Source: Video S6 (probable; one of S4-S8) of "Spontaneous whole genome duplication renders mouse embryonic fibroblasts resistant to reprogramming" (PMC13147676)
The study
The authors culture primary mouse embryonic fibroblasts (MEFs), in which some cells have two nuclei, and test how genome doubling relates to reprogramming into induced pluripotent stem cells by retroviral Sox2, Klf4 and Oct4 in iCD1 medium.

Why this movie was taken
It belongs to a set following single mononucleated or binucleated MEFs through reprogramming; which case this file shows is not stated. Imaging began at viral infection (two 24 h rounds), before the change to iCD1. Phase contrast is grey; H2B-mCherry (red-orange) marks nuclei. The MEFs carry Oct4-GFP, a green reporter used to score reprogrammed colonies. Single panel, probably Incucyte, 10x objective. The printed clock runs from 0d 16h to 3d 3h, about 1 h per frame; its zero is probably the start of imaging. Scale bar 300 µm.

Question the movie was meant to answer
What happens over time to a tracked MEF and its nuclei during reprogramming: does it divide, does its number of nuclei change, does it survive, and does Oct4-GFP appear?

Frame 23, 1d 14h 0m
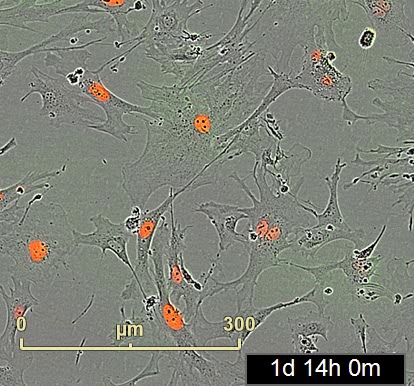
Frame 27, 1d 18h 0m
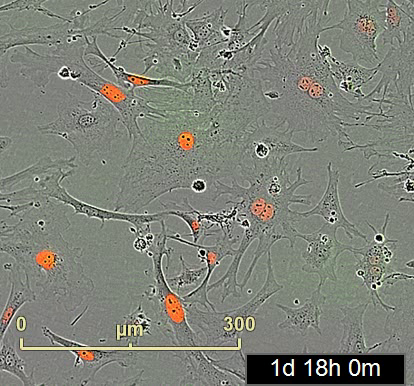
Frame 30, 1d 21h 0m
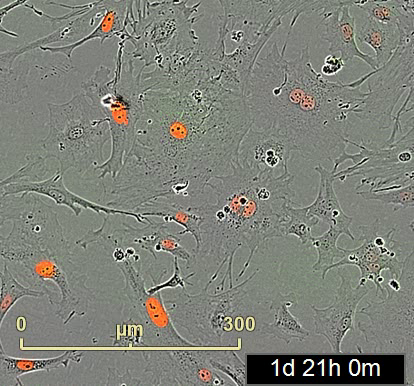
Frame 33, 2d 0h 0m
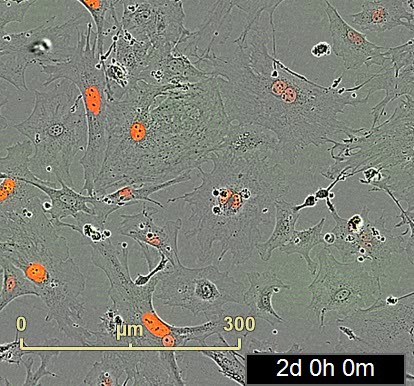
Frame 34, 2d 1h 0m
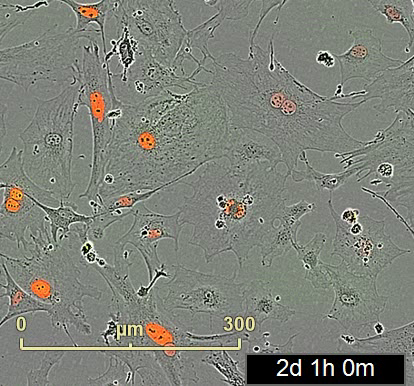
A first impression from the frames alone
A binucleated cell rounds once and yields two mononucleate cells. Seen: two touching nuclei persist for hours, the cell is one dense ball at 1d 19h, and from 1d 20h two nuclei lie apart, each in its own spreading cell. Known: two nuclei entering mitosis together can place their chromosomes on a common spindle. Inference: if it was truly binucleated and replicated both nuclei, each daughter could carry one doubled genome, so a count of one nucleus would hide whole-genome doubling. A lobed single nucleus, or a cell in which each nucleus simply went to one daughter, remains possible.

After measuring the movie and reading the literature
Binucleate-looking mouse fibroblast divides into two single-nucleus cells
One bystander mouse fibroblast that showed two touching nuclei for about seven hours rounded up once and became two separate cells with one nucleus each, a fate of two-nucleus fibroblasts that the source paper already reports, films and counts.

The one test that would settle the interpretation, DNA content of the pair and its daughters, cannot be run on this movie. What follows is one cell and one event.

The event is real. In the upper-right corner a weakly labelled fibroblast enters the field at frame 20 with two adjoining nuclei. A dark cleft separates them in frames 23-25, and they overlap in frames 26-27. At frame 28 the cell is one dense ball; at frame 29 there are two cells, each with one nucleus and a border between them. The field drifts and jumps, so I placed the cell relative to a steady binucleate neighbour. The ball lies where the pair was, and a second bilobed nucleus nearby is another cell. The daughters share the label about equally and stay mononucleate to about frame 36.

The simplest account is that a binucleate fibroblast entered mitosis and divided into two mononucleate, probably tetraploid cells. Of three other movies opened, two contain a binucleate cell that does this: MOESM9 at frames 24-26 and MOESM10 at frames 94-96.

The main alternative is one deeply cleft diploid nucleus. Several measurements lean that way. The pair's area, 147-182 pixels, is half that of the binucleate cell in MOESM9 and equals a single pre-mitotic nucleus here, and its daughters are no larger than nearby single nuclei. The binucleate cell in MOESM10 is equally small, so size decides nothing. Label halving also fails to discriminate, because an ordinary division looks similar. Common spindle, replication and doubled daughters are inference.

The source paper already contains the finding. It states that about 30% of binucleate MEFs divide to form mononuclear tetraploid cells, shows one with a cell-cycle reporter in Fig. S3A, and makes division into mononucleate progeny two of its four fates in Fig. 2B and 2D. Fig. 4F shows further examples. This movie matches Fig. 2 Case 2, and the bystander is an unmentioned extra. The nearest outside paper is PMC3208627: drug-induced binucleate primary MEFs mostly enter mitosis, and those with normal p53 cluster centrosomes. Bipolar divisions of binucleate human cells have been followed by FISH.

The caution that counting nuclei can miss doubled genomes is reasonable, but it follows from the authors' own statement. I rate the observation confirmed, its ploidy reading untested, and the finding already reported.

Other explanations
1) One deeply cleft diploid nucleus dividing normally, about 0.3. For: small total area, daughters no larger than nearby dim single nuclei and similar to same-age nuclei of the neighbour that failed cytokinesis. Against: a clear dark cleft over three frames, and an equally small binucleate cell in MOESM10.

2) Each nucleus goes to one daughter without mitosis, about 0.07. Against: nuclei overlapped, then one dense ball with label nearly gone for one frame. Not strictly excluded at 1 h per frame.

3) Two abutting cells or an identity swap, about 0.03. Against: no boundary between the nuclei, a single ball, all three nuclei accounted for by relative tracking.

4) Splice, drift or focus artefact: the field jumps, but the neighbouring binucleate cell is continuous throughout.

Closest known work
PMC13147676 (source, opened): same cell type and experiment, same fate reported, filmed and counted; differs only in that this individual cell is not pointed out.

PMC3208627 (opened in passages; nearest outside paper): cytochalasin-induced binucleate primary MEFs; 88±4% of p53+/+ entered mitosis, bipolar mitosis with two daughters is shown, 93.7±1.6% of p53+/+ tetraploid MEFs showed centrosome clustering. Differs in drug induction and no reprogramming factors.

PMC5355243 (opened in passages): live imaging plus FISH of bipolar divisions of binucleate human epithelial and mesothelial cells; differs in cell type and asbestos.

PMC554097 (opened in passages): binucleate primary human fibroblasts and the tetraploidy checkpoint; this division not shown in the passages read.

PMC11287020 (abstract only): pseudo-bipolar mitosis with clustered centrosomes after genome doubling.

Left as new: nothing but one more unlabelled example.

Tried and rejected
Nuclear area as a ploidy proxy: against MOESM9 it argued for a diploid-sized pair, but the MOESM10 binucleate cell is equally small, so the proxy was rejected.

Integrated H2B as a DNA proxy: expression differs several-fold between cells, and sums are not conserved. In MOESM9 the sum is 38514 before, 18374 at frame 26 and 49469 at frame 27. Only approximate sharing between sisters is usable.

Ordinary-division control (upper-left cell, frames 42-45): mother 236-321 px; daughters about 102 and 110 px, label sums 14371 and 16511 against 35228 in frame 42. A bright neighbour merges with them in frame 44, so assignment is by eye. Approximate halving therefore does not separate the models.

Whole-frame drift correction was unreliable in early frames, so a neighbouring cell was the reference. The pair's origin could not be traced.

